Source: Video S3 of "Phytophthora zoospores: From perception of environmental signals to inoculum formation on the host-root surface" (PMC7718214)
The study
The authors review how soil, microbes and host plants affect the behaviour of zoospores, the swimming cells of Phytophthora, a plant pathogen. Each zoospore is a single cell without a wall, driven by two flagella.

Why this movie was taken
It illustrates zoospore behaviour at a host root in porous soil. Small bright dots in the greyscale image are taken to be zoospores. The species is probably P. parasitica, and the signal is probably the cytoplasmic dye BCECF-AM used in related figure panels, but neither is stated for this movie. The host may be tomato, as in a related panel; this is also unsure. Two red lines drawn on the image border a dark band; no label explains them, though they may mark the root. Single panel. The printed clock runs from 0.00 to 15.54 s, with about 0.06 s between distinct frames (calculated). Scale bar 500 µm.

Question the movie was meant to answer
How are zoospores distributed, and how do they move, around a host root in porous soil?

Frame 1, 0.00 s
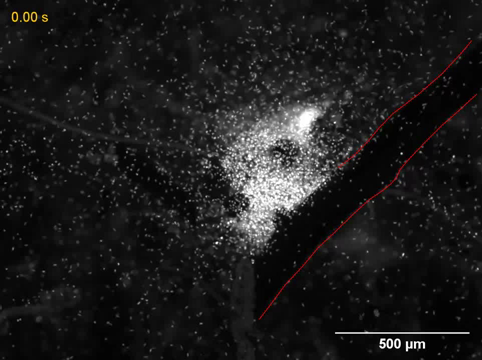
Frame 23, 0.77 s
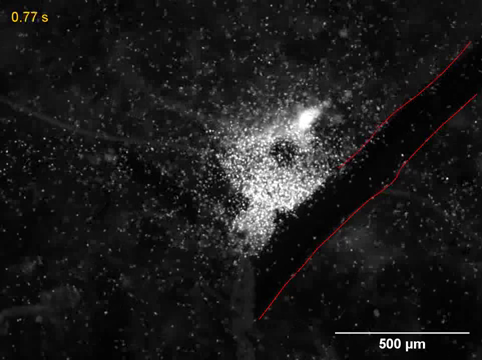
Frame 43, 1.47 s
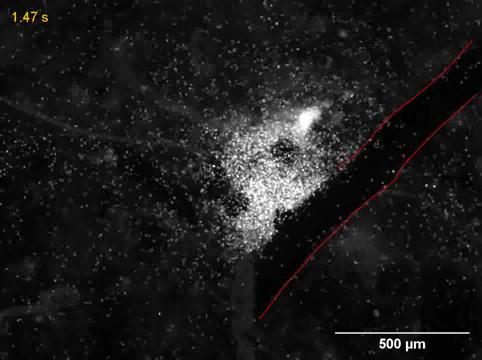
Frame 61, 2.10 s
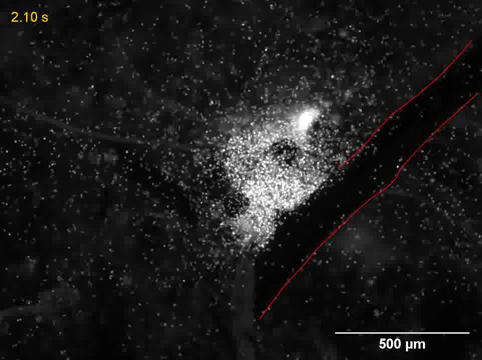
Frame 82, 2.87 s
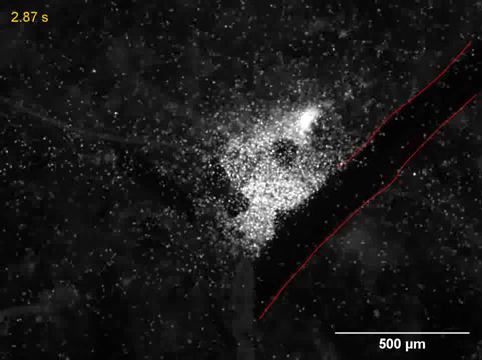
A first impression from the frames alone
Crowd looks denser than its fourfold slowing alone would explain. Frames and notes: crowd members move at about 40 µm/s against about 160 µm/s in open water, and the crowd stays in place for 15.5 s. Established: random swimmers that only change speed, with no directional bias, settle to a density roughly inversely proportional to speed. Slowing alone should then give about fourfold enrichment. Inference: the crowd merges into near-continuous signal while open-water cells stand well apart, so the enrichment looks greater than fourfold. A second process would then be needed, such as biased turning toward a source, cell-cell attraction, trapping in a pore, or a deeper water column at this spot. This turns 'slow swimming can hold the crowd' into a testable budget.

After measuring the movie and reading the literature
Zoospore crowd is too dense for slowing alone
In one movie of one crowd beside what is probably a root, swimming Phytophthora spores move about four times slower than in open water but appear at least ten times more crowded per area, so slow swimming alone does not account for the gathering unless the water is much deeper there, which could not be tested.

First the limits: this is one crowd in one movie, and the image gives cells per area, not per volume. The deciding test, a depth-resolved count, cannot be run here.

Zoospores could gather at a root by slowing once there or by steering there. Swimmers that only slow, without directional bias, should at steady state reach a density inversely proportional to speed, as verified in light-driven bacteria. The first reader suggested that this crowd exceeds that budget, without measuring it.

The slowing is real. Spectral decorrelation, which needs no linking, gives 38-45 µm/s in 3 of 3 crowd windows and 146-181 µm/s in 8 of 8 open windows. Artificial crowds made by summing open-water patches still read about 165 µm/s, although nearest-neighbour linking fails at that density.

The projected excess is also real. Calibrated or blur-resistant measures give 10-25 times open water. Density times speed exceeds the far-water range in 11 of 11 independent crowd windows, by about three- to sevenfold. Only raw spot counts, which saturate, would fit slowing alone (1.3-fold).

Outside the crowd the excess declines outward in 6 of 6 sectors, and in 5 of 6 it clearly exceeds far-water scatter at 80-160 µm; cells there mostly still swim at 130-147 µm/s. Radial velocity is near zero. Simulated swimmers show that the tracker recovers about half of a real drift, so a flow above roughly 10 µm/s should have been seen. Unbiased swimmers should leak out faster than that, which implies a balancing inward bias, but only if depth is uniform (inference).

Turning offers a hint. At 120-200 µm outward-going cells turn more than time reversal allows, by more than unbiased simulations give and less than a 40% bias would. Against it, the effect shrinks with reverse linking, is not significant at 60-120 µm, and one sham ring is significant with opposite sign.

Depth remains the main rival. The sand-grain movie shows projected density varying many-fold at similar speed without a root, and no halo lies on the far side of the putative root. So the observation is confirmed; the need for a second process is partly supported; its identity is untested.

The paper says only that zoospores 'rapidly converge' on roots in soil, and its still of this movie adds nothing. The nearest paper, PMC11554144, attributes aggregation to raised tumbling at unchanged run speed. What remains new is one measured density-speed budget for a soil crowd, a fresh case of long-known homing.

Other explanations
1. Deeper water or better focus here (0.35; untested and not excluded). For: density is projected; movie 2 shows many-fold projected variation at similar speed; zero net flux is also what a depth difference predicts. Against: the halo falls off in 6 of 6 sectors over about 300 µm regardless of visible texture; high-frequency share rises rather than falls, though slow cells also blur less.
2. Slowing alone, density as 1/speed (0.07). For: raw saturated spot counts x speed give only 1.3x in the core. Against: all calibrated measures exceed 4x; halo excess with little slowing.
3. Pore trapping or encystment alone (0.06). For: about a quarter of fine structure is static; crowd abuts the dark band. Against: does not explain extra moving cells in the halo.
4. Outflow from a local source (0.02). Against: no outward flux above the roughly 10 µm/s sensitivity; constant crowd variance.
5. Linking error in speed: rejected by the summed-patch control.
6. Clipping, bleaching, duplicate frames, drift: checked and not causes.

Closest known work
Nearest, PMC11554144 (opened): zoospores tumble more in glutamate at unchanged run velocity; simulated aggregation by retention (positive klinokinesis). Same: gathering and more turning (persistence also falls toward this crowd). Differs: homogeneous chambers, no density-speed test at a root, no 4-fold slowing.
PMC6534614 (opened): density x speed = constant verified in light-driven E. coli; rule requires direction-independent tumbling. Same test; different organism, controlled speed.
PMC7409359 (opened passages): K+-induced P. parasitica aggregates; 84% of cells above 7 µm/s. No root, soil or budget.
PMC9068220 (opened passages): P. parasitica run-and-tumble, D = 3.5e-4 cm2/s; no aggregation.
PMC4904020 (not opened; abstract): rapeseed roots attract zoospores and stop their swimming.
Savory 2014 and Galiana 2019: seen only as citations.
Left as new: one measured projected density-speed budget for a soil crowd, and its fast-swimming halo.

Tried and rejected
Nearest-neighbour speed in the crowd: unreliable. Spot counting in the crowd: saturates near 160 per window. Variance as sole density measure: inflated by sharper slow cells, hence a range; long-wavelength values also differ with window size (11-13x in 64 px, 20x in 32 px). Net inflow: none found. The 20 µm/s offset in a check was added after tracking and is not a sensitivity test; the rendered swimmers in a check replace it and show the tracker recovers only about half of a uniform drift, and overstates a turning-driven one (-34 for -28). Turning bias: weak, linking-dependent. Raw forward turn differences discarded, because spatial heterogeneity alone produces them.

